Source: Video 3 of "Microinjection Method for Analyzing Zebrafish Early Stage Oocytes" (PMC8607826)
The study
The authors describe a bench protocol for injecting mRNA into very small early-stage (stage I, about 40–100 µm) zebrafish oocytes. Ovaries are dissected from juvenile or adult females, later-stage oocytes are removed, and small clumps of stage I oocytes are held in an agarose disk for injection and later imaging.

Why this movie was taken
It demonstrates one handling step before the molten 0.8% agarose is added. Clumps of ovary lie in L-15 medium (with phenol red) in the round well of a glass bottom dish (10 mm microwell in the protocol). The tools named for this step are forceps and a fine gel loading pipette tip. The view is a single colour panel, apparently through a stereomicroscope; no fluorescent marker is described for this step, and the oocytes have not yet been injected. Fish genotype and age, frame interval and scale bar are not given. The XML caption is uninformative; the identification rests on file order, the protocol text and the frames.

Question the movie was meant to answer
How are the oocyte clumps and the liquid around them handled at this step, and how do their positions and appearance change?

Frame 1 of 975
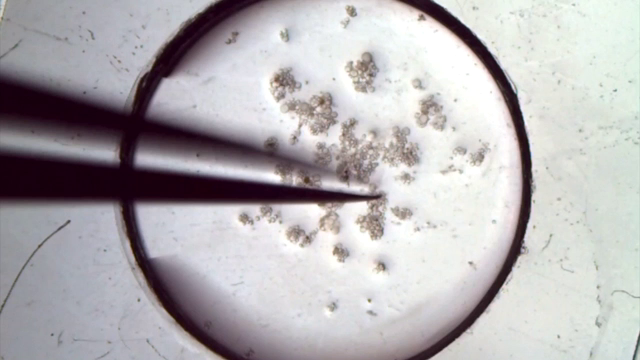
The clumps are pieces of zebrafish ovary, in which each early oocyte is a single large germ cell held among its neighbours by somatic follicle cells and stroma. In zebrafish generally, stage I oocytes are arrested in meiotic prophase, with a large nucleus, a Balbiani body that sets the animal–vegetal axis, and little or no yolk. Lacking the dense yolk of later stages, they transmit light well, and here the unlabelled cells show up mainly by refraction at their rounded surfaces.

The oocytes now sit as roughly twenty grape-like clusters and several small fragments, mostly in the middle of the well. Many retain smooth, round outlines, which suggests that dissection left them largely intact, though this view cannot test viability. There is no scale bar, but if the well is the protocol's 10 mm one, most spheres are about 80–150 µm across and the few largest about 260 µm. Stage I ends near 140 µm and stage II, when cortical granules form, runs to about 340 µm (PMC9207522), so a few cells have probably grown into stage II. The clusters' cohesion probably reflects the surviving somatic tissue, which lets many fragile cells be moved as one piece.

The forceps already reach in among the central clusters, and medium appears to surround the tissue. The step tests whether clumps can be gathered and liquid withdrawn without tearing, losing or drying the oocytes before agarose immobilises them for injection.

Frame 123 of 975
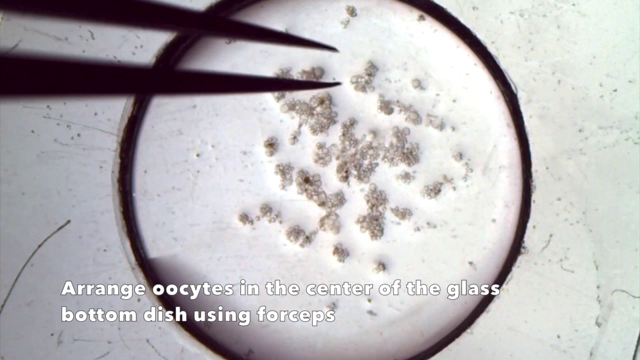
The oocyte clumps respond to the forceps as soft, linked pieces of tissue. A peripheral clump is first drawn inward, leaving a few small fragments behind. A neighbouring clump, compact before, is then pinched and drawn out into a loose string of oocytes reaching toward the middle of the group. A third clump is torn in two: the tips close on it, a soft-edged piece leaves with them, and it is set down beside the clump's other neighbour. The piece takes along the largest round oocyte, and the parent clump is left visibly smaller.

This stretching and splitting suggests that follicle cells and stroma yield between oocytes more readily than the oocytes themselves deform, since most cells, including that large one, still look round and no rupture is evident. Small leaks or membrane damage would not show at this scale.

Untouched clumps barely move, so direct contact, rather than medium flow, does most of the moving; the clumps probably rest on the glass under their own weight, perhaps with weak adhesion. Gathering them centrally should keep them together for embedding.

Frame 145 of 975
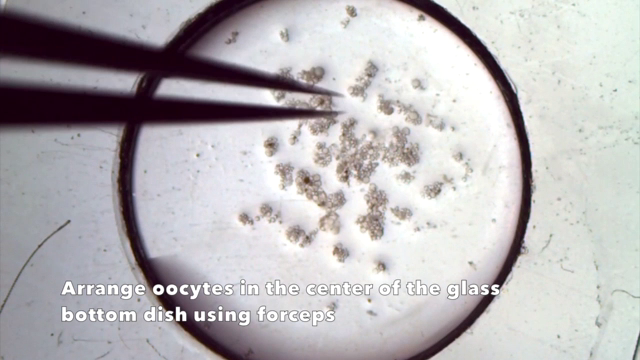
One small ovary clump beside the central mass yields to the forceps and keeps its new shape. The tips close around it, and after release it is slightly longer, with its near end drawn toward the middle and its far end almost in place. It does not visibly spring back while the tips lift and reposition, so the links between oocytes behave more like a loose, plastic tissue than an elastic one. Follicle cells and stroma probably slid or partly separated, though adhesion to the glass could also hold the stretched form.

Its oocytes still look round, and no piece is clearly carried off on the tips. Neighbouring clumps stay put even as the forceps sweep above them, further evidence that contact moves the tissue more than stirred medium. The tips now lie over another clump, with no clear displacement yet.

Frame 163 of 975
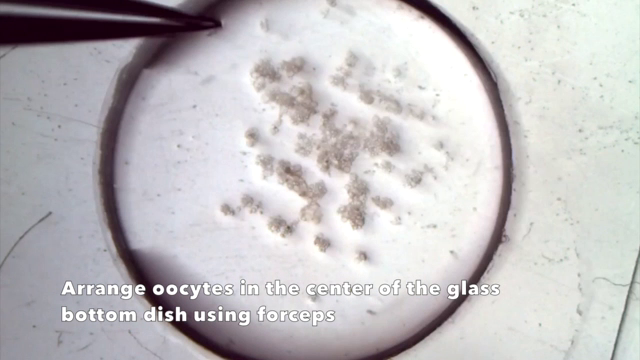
The oocyte clumps hold the arrangement they were given. Once the forceps lift away, the tissue they had covered comes into view as a few closely packed clumps beside the central mass, with no sign that the release dragged them or pulled oocytes free. Their outlines then stay steady while the tips move around the edge of the well.

At the end the dish itself shifts, and central clumps and small outlying pieces travel with it by the same amount, keeping their spacing. Loosely suspended tissue should lag or scatter in the medium, so this strengthens the idea that the clumps rest on the glass, held by weight and friction or weak adhesion. The oocytes' softer outlines here are motion blur, not swelling or clouding of the cells.

The tips now lie over a small outlying fragment near the rim, probably the next piece to be gathered, but they hide whether they have touched it.

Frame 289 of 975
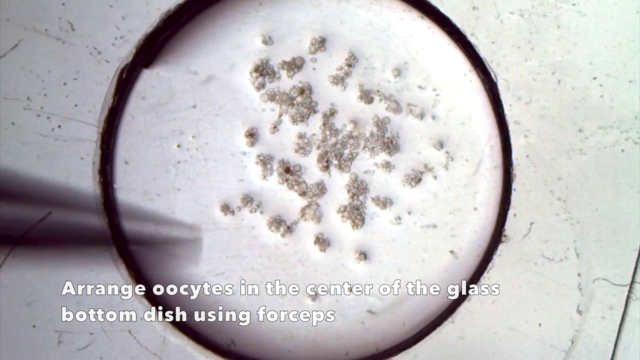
The outlying ovary pieces on this side of the well are cleared or brought in, each moving as a coherent unit. The small curled fragment under the tips is no longer on the floor once they move on; they pause beside the group, but no new piece appears there, so it was probably carried off on the tips. A multi-oocyte clump near the rim is then touched, lifted out of focus and set down about a millimetre nearer the group, taking the well as 10 mm wide. A smaller fragment is gripped in turn and ends several cell widths nearer; both stay where they are left.

The clump's cohesion suggests that follicle cells and stroma still bind its oocytes firmly enough to survive being carried, though a tiny satellite now beside it may have come loose. The untouched clumps keep their spacing, again consistent with tissue resting on the glass. Oocyte outlines are crisp and round again, supporting motion blur as the cause of the earlier softness. Some clumps have darker centres, perhaps from overlapping cells, denser older oocytes or damaged ones; this view cannot distinguish them.

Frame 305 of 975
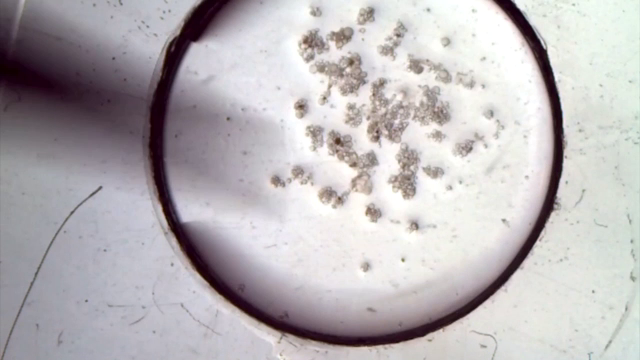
The ovary clumps now keep their arrangement without being held. The dish is moved abruptly, smearing the tissue by motion blur, then nudged again more gently. Each time, large clumps, small satellites and the well rim shift together. The clusters neither spread nor roll apart, and their oocytes look as round as before.

This adds a quicker test of the idea that the tissue rests on the glass. Weight and friction could be enough, since a thin layer of medium would largely move with the dish and exert little shear; weak adhesion of follicle cells or stroma is possible but not shown. The loose strings also survive, so the remaining tissue links withstand this disturbance. That stability should help the clumps stay gathered when liquid is exchanged, though suction and poured agarose will pull harder.

The forceps have left the tissue, and only a defocused tool hangs above the well. One small, round fragment still lies apart from the group.

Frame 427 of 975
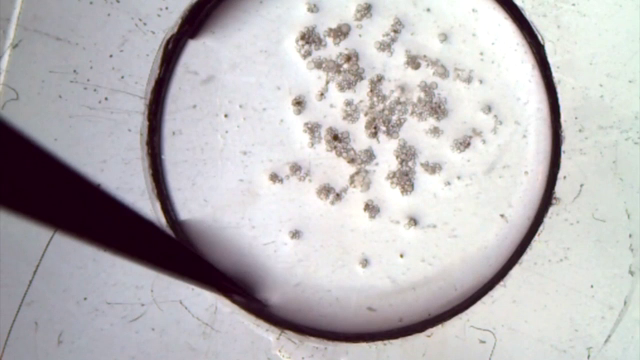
A small piece of ovary, probably a few oocytes held together by somatic tissue, is brought out from the wall of the well onto the open floor. Two small pieces already lie in the shade of the wall when the tool arrives. The tips work on the nearer one, which is dislodged. After further passes a dark knob shows at the tips just before a piece is left on the floor, about a millimetre from the wall pieces if the well is 10 mm wide. One piece stays by the wall. The tips then handle the freed piece twice more, and it ends nearer the main mass.

Every visible clump is still in place, so the piece did not break off the group; the wall tissue is its source. If it clung to wall or tool, surface tension or sticky stroma could explain why it needed repeated handling.

The untouched clumps keep their spacing despite this nearby stirring, and their oocytes remain round. Two small pieces now sit apart on the open floor, while the tips have returned to the wall, where the other piece lay.

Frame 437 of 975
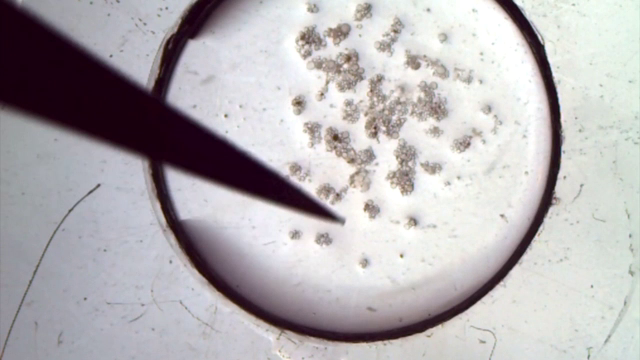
A second small piece of ovary, a compact cluster of a few rounded oocytes, has come to rest on the floor near the edge of the group. It comes from the shaded wall: the remaining piece there is under the tips at first and is gone once they lift, a blurred knob rides at the tips while they cross out of focus, and the cluster lies beneath their path when they come back into focus. The moment of release is not seen.

This fits the transfer of the previous piece. Sticky stroma or follicle-cell surfaces could cling to the tool, then let go when the piece meets medium or glass. The oocytes stay together through the transfer, so somatic links probably still hold them.

The visible clumps have not moved, so release is gentle enough not to disturb settled tissue; one nearby clump is hidden by the tool for now.

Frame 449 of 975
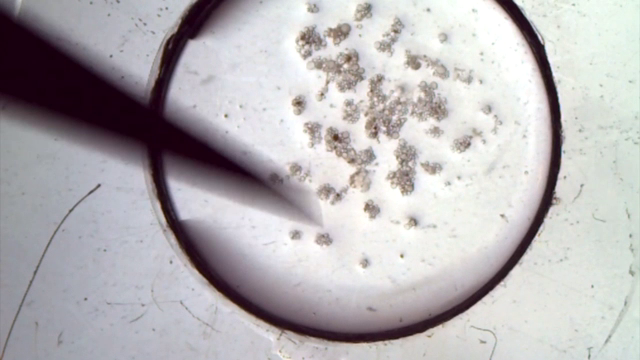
The ovary pieces hold their places as the tool lifts away, so the newly delivered cluster now seems to have let go of it completely. The tips swing back over the edge of this cluster, pause, then rise out of focus, and the cluster neither follows them nor changes shape. Whatever made it cling before, perhaps sticky stroma or the thin film of liquid on the tool, no longer outweighs its own weight and its contact with the glass. The tips may not have touched it this time, so this is only a weak test of adhesion.

The nearby clump that the tool had covered comes back into view as a compact group of oocytes, apparently where it was before. That makes it an even less likely source of the new cluster and favours carry-in on the tips. No other clump shifts, and the oocytes still look round, so withdrawing the tool puts little visible strain on the tissue.

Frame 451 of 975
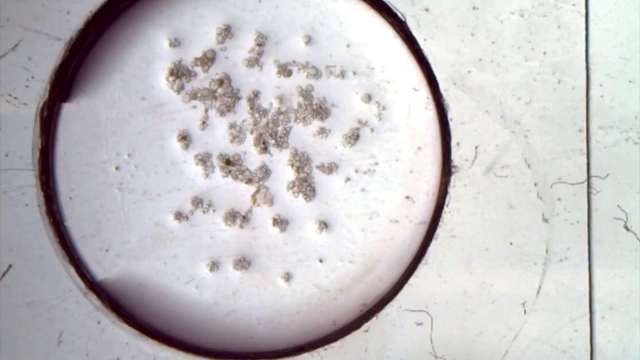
The oocyte clumps keep their arrangement, including their orientations, while the dish is moved and turned. The well's rim marks, the main mass and the outlying pieces have all shifted together and rotated about 15 degrees anticlockwise. Stretched strings of oocytes have turned by about the same angle as the compact clumps, and the oocytes still look round. This adds rotation to the evidence that the tissue rests on the glass, since freely floating pieces should drift or lag in turn. It cannot tell weight and friction from weak adhesion.

The jump is so abrupt, with the tool gone at once, that the recording was probably cut here. How fast the dish turned, and so how much shear the tissue felt, is unknown.

With the tool away, the pieces it had overlapped are visible in their expected places and the recently delivered cluster remains on the floor, supporting its full release. No oocyte loss or liquid withdrawal is evident.

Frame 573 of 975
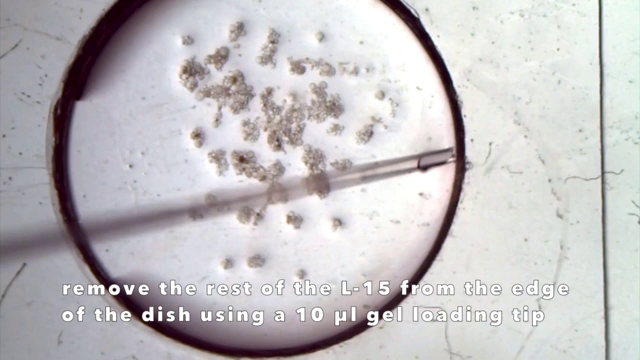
The oocyte clumps stay settled as removal of the remaining L-15 begins. A gel loading tip enters near the small outlying pieces, then reaches the rim, well away from the main mass. Its dark, strongly refracting walls then become pale and a curved boundary appears near its mouth, so medium has probably entered and replaced air, although the falling liquid level itself cannot be seen.

No clump streams toward the tip. The tissue and rim shift only slightly together, so the dish moved, not the oocytes. Drawing from the edge probably keeps flow over the clumps weak. A tiny dark speck disappears after the tip passes over it; it could be debris or a damaged cell.

The exposed oocytes remain round, with no visible collapse or spreading. As the film thins, surface tension may pull harder than suction, and evaporation could concentrate salts, so the clumps should stay in this state only briefly. The caption's "rest of the L-15" implies that some was removed earlier, probably off camera.

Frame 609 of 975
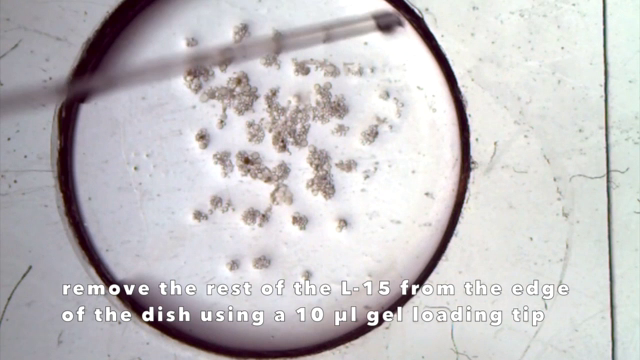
The oocyte clumps keep their arrangement while liquid removal is tried at a second stretch of the rim. The tip lifts away, goes to another part of the edge, passes out of view beyond it, then returns out of focus above the well. Tissue and rim shift slightly together, and no clump is drawn toward the tip's path. Flow or surface tension at the clumps therefore stays too weak to overcome their weight and contact with the glass, though any suction out of view cannot be judged. A tiny round speck beside the first stretch of rim, perhaps a loose cell or debris, is gone as soon as the tip leaves it, so loose particles close to the mouth probably can be taken up or cling to the tip.

The pieces the tip had covered reappear apparently in place, including a joined pair of clumps and a paler cluster, perhaps of more translucent oocytes. The exposed cells remain round, with no visible flattening or shrinkage, so a film of medium probably still covers or surrounds them.

A faint wavy line on the bare floor, well away from the clumps, keeps the place and length it has had since the dish was turned. A mark or residue on the glass therefore seems likelier than the moving edge of a thinning film.

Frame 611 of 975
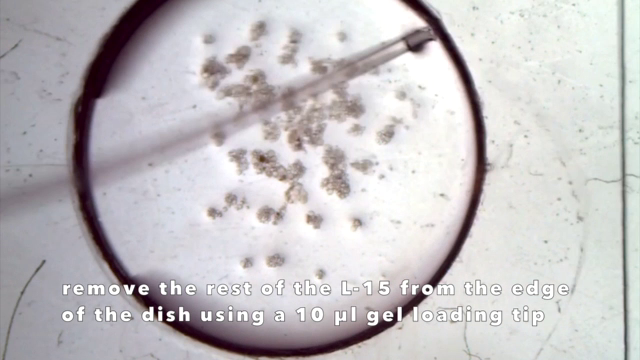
The oocyte clumps hold their places as the gel loading tip comes down against the rim, near where it had been hovering. Clumps, small fragments and well wall shift together with almost unchanged spacing, so the dish was pushed, probably by the tip's contact. Even loose strings and single fragments keep pace, and none streams toward the mouth. Either suction has not started or flow at the clumps is too weak to overcome their weight and contact with the glass; the liquid level cannot be read.

Oocyte outlines soften, most clearly in clumps near the tip, while cells farther away still look round. Because this is so sudden and uneven, motion or bending of light at a disturbed liquid surface explains it better than swelling or lysis. A small cluster the tip had covered reappears apparently in place, so no tissue loss is evident.

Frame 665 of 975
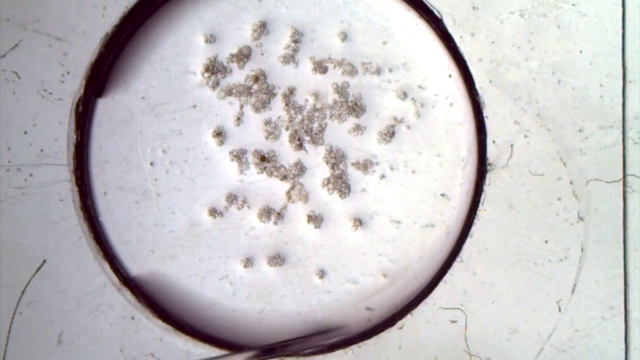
The oocyte clumps come through the rest of the edge suction in the arrangement they had before it. The gel loading tip is lifted and brought to further stretches of the rim, once passing out of focus close to the small outlying pair, yet neither that pair nor the looser strings shift toward it. A film of medium probably remains around the tissue; its thickness cannot be read, and suction at each stop is inferred from the caption.

Individual oocytes are sharply outlined and round again, including those that looked soft when the tip came down. Such quick recovery fits motion or a disturbed liquid surface, not swelling or lysis. No shrinkage or flattening is visible, though this brief exposure does not test viability.

The faint wavy line on the bare floor stays fixed, again favouring a mark or dried residue on the glass over a retreating film edge. The tip, darkened by the shade of the wall and out of focus, now lies along yet another stretch of rim, still clear of the oocytes.

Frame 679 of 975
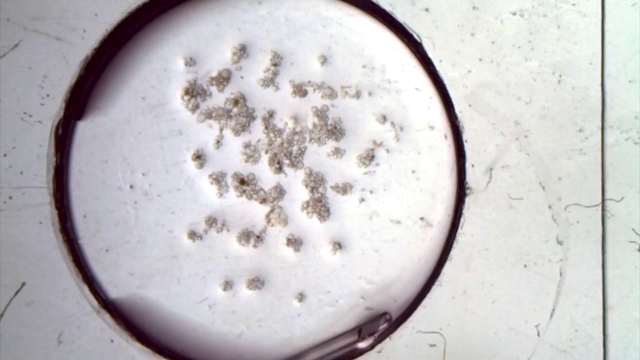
The oocyte clumps stay where they were put while medium is probably drawn from one more stretch of the rim. The gel loading tip comes into focus there as a hollow, open-ended tube with a curved boundary near its mouth, which suggests liquid meeting air inside or around it.

The dish moves in two steps, first as the tip slides along the wall and again as it settles there. Clumps, small outlying pieces and rim move together with unchanged spacing, so no tissue is pulled toward the mouth. Flow probably weakens quickly with distance, leaving weight and contact with the glass to hold even the nearest small cluster. A tiny pale speck between that cluster and the tip also stays put, so even light particles a short way from the mouth are not drawn in here.

Oocytes remain round, with no visible shrinkage or collapse, consistent with tissue that is still wet.

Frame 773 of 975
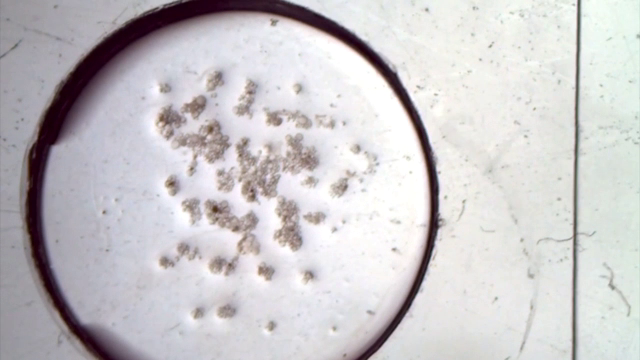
The oocyte clumps keep their arrangement as edge suction ends at this stretch of the rim and the gel loading tip leaves. The tip stays against the wall, lifts away and then is gone, and no cluster follows it or slides back. If suction had been pulling the tissue against an elastic attachment, some recoil would be expected; its absence suggests the clumps were resting under little strain.

The dish moves several times, including after the tip has gone, and even loose strings and single fragments travel with the rim at nearly unchanged spacing. The latest softening of oocyte outlines comes with a blurred rim, so it is motion, not swelling. Just before that the cells were round, with no visible collapse, so a film of medium probably persists, though its depth cannot be read.

The tiny pale speck near where the tip worked, a loose oocyte or debris, is still in its old place now that the tip has gone.

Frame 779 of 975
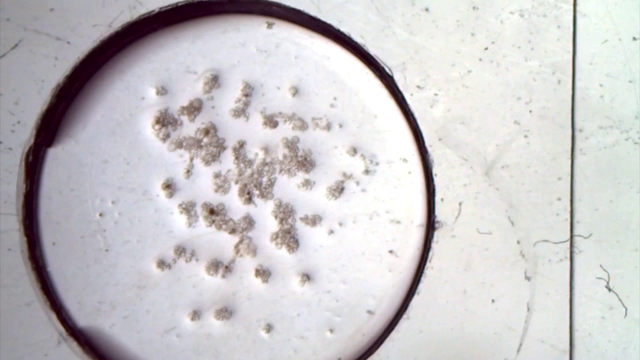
The oocyte clumps did not visibly rearrange in this short interval. The dish makes one small shift, and clumps, loose strings, outlying fragments and rim all move together with the same spacing. With no tool in view, the tissue remains on the glass after suction, held by weight, friction or weak adhesion.

Individual oocytes are distinct and round again, including in the loose arc of small pieces beside the main mass, with no sign of collapse. The arc's bright interior persists, so nothing there shows a change in the liquid around these pieces.

The softness lasted only as long as one repeated picture was held on screen and cleared with the next one. That fits the blur of a moving dish and argues against swelling or lysis.

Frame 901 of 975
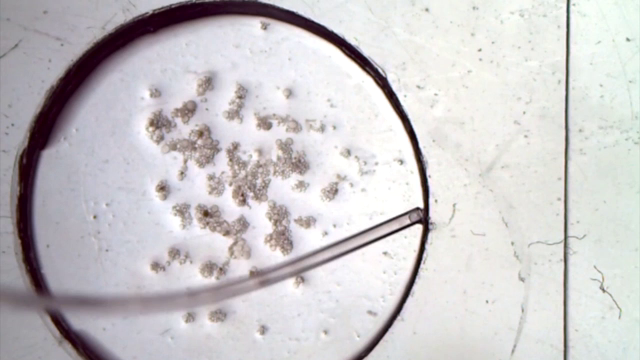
The oocyte clumps keep their places as medium is probably drawn again, this time back at the stretch of rim where its removal began. After a spell with no tool in view, the gel loading tip arrives with a short plug at its mouth. The plug lengthens slightly and then shrinks to about half, and a small bulge of liquid clinging outside the tip at the plug's edge disappears with it. Little free liquid may therefore be left to draw here, although capillarity or a change in pipette pressure could also move it.

No clump or loose string streams toward the mouth. Tissue and rim make the same small shifts, so weight and contact with the glass still outweigh any pull from flow. Around the loose arc of fragments nearest the tip, faint grey streaks become clearer before the tip arrives and persist. They may mark a thinning film curving around the tissue, but stroma or residue is also possible.

The uncovered oocytes remain round and distinct, with no visible collapse. That fits tissue that is still wet, though it does not test viability.

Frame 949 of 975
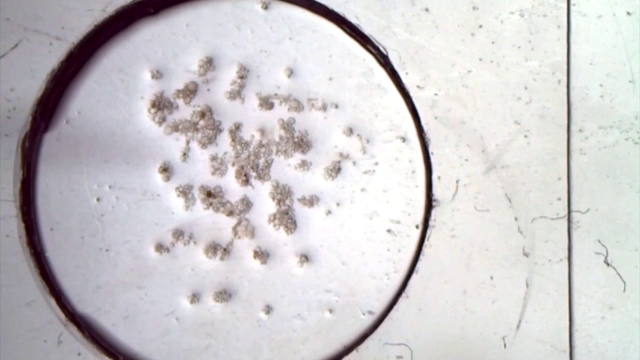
The oocyte clumps stay settled through the last of this suction and as the gel loading tip withdraws. While the mouth rests on the rim, a second faint boundary briefly appears farther up its bore, then is no longer seen, though the short plug at the mouth persists. A small slug of medium or an air bubble probably travelled up the tube, so some liquid may still have been coming in, a little more than the nearly spent draw I inferred before; a mark in the tube wall is also possible.

No cluster follows the tip as it lifts away, and those its shaft had overlain reappear in place. Clumps, loose strings and rim then shift and turn slightly together, so weight and contact with the glass still hold the tissue even with much of the medium probably removed. A soft grey shade near the wall is probably the defocused tool still overhead. Oocytes remain rounded, with no visible collapse, consistent with a residual film keeping them wet. No agarose is visible yet.

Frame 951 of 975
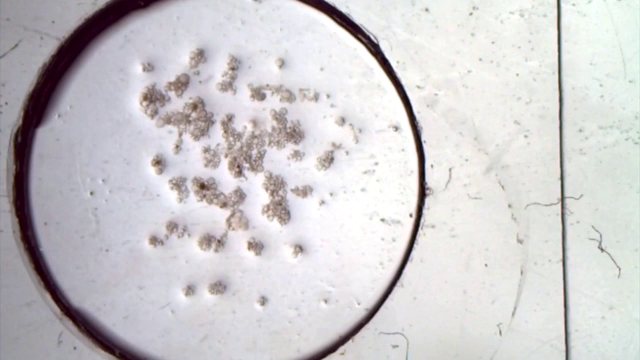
The oocyte clumps do not rearrange in this brief interval. The dish shifts and turns by about a degree, and compact clusters, loose strings and outlying fragments move with the rim at unchanged spacing. Even the small cluster hanging from the main mass by a thin stalk keeps its angle and length, so its somatic link is not visibly strained. With much of the medium probably gone, tissue that rides the glass this closely is held by weight, friction, weak adhesion or the surface tension of a remaining film; this movement cannot separate them.

The oocytes stay round and distinct, with no visible collapse. The faint wavy line on the bare floor moves with the dish too, further favouring a mark or residue over a retreating film edge. The soft grey shade near it has gone, probably because the defocused tool has left, rather than because liquid drained.

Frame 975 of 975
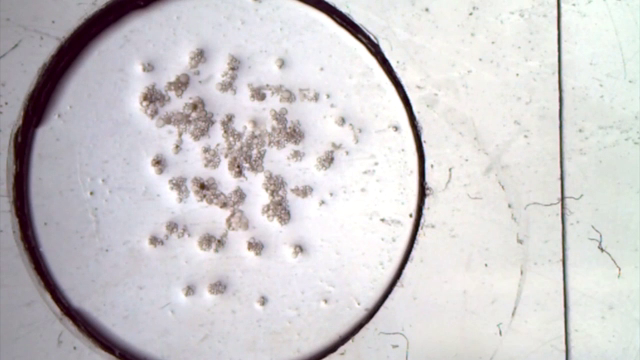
The ovary clumps did not visibly change in this last interval. With the dish still and no tool in view, compact clusters, the loose arc and the small outlying pieces all keep their positions, and the oocytes stay round and distinct.

Earlier stability was mostly seen while the dish moved. Here, the stillness shows that any residual flow or surface tension in a remaining film is too weak to draw neighbouring pieces together or flatten cells over this short time. A film probably still wets the tissue, but its depth cannot be read, and slow drying or salt concentration could escape notice.

The movie ends with the oocytes gathered as linked groups, probably still bound by follicle cells and stroma, and no agarose visible. It therefore supports gentle handling up to embedding, but leaves untested whether the clumps hold when agarose is poured, and whether the oocytes remain viable.

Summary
Each early zebrafish oocyte is a large germ cell, probably bound to its neighbours by follicle cells and stroma, so a pinch of ovary moves as one soft piece. No frame interval is given, so times are frame numbers. From frames 1 to 289, the forceps drew peripheral clumps inward. Some moved whole, one stretched into a loose string and another was torn in two, with a piece carried to a neighbour (by 123). The remainder of that torn clump was then stretched and kept its lengthened shape (145), suggesting that the links between oocytes yield before the cells do. Two more small pieces were lifted from the shaded wall and left near the edge of the group (by 427, and at 437). After a probable cut (451), a gel loading tip worked at several stretches of the rim and finally back at the first (573–949), probably withdrawing L-15. No clump visibly streamed toward it, and clumps travelled with the dish whenever it moved. Weight, friction, weak adhesion or a remaining film could hold them. Oocytes stayed round to the end (975); brief softening came with dish movement.

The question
The movie answers this partly. It shows the handling clearly: forceps gather the clumps by direct contact (1–289), small pieces are brought in from the wall (by 427, and 437), and a gel loading tip is applied only at the rim, with the caption stating that the remaining L-15 is removed there (573–949). Positions change during forceps work. Once the dish has been turned (451), measured clumps hold their spacing to about half a pixel, roughly 12 µm if the well is 10 mm wide, through suction and dish movements to 975. Oocyte appearance shows no lasting change. Liquid removal is less clear: boundaries inside the tip (573, 679) and a plug that shrinks (901) suggest uptake, but the medium's depth and the volume removed cannot be read. Two tiny specks near the tip's path vanish (by 573, and 577), so small loose particles may be lost. Viability and stability under agarose are not tested.

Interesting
The clumps split and deform without visible recoil (123, 145), as if follicle cells and stroma slide or separate while oocytes stay round. I am confident of the tearing and moderately sure of the lasting deformation, less of its cause, since the glass could hold the stretched shape. Pulling clumps on a non-stick surface, with membranes and collagen labelled, would separate these.

Sphere sizes vary, and some clumps have dark centres while one is unusually pale (305, 975). Scaled by a 10 mm well, the largest spheres are near 260 µm, in the stage II range (PMC9207522), so the clumps probably are not purely stage I. Dark areas could be overlapping cells, older oocytes or dying ones; the pale clump may hold more translucent cells. The contrast is clear, the meaning uncertain. Scaled confocal imaging with a nuclear stain and a viability dye would test it.

Oocytes show no visible shrinkage or collapse after suction (779–975). A wetting film probably protects them, but drying or salt concentration over longer times could still harm them. I am fairly sure of the shape, unsure of their health. Timed exposure, measuring diameter, membrane integrity and survival after embedding, would define a safe limit.

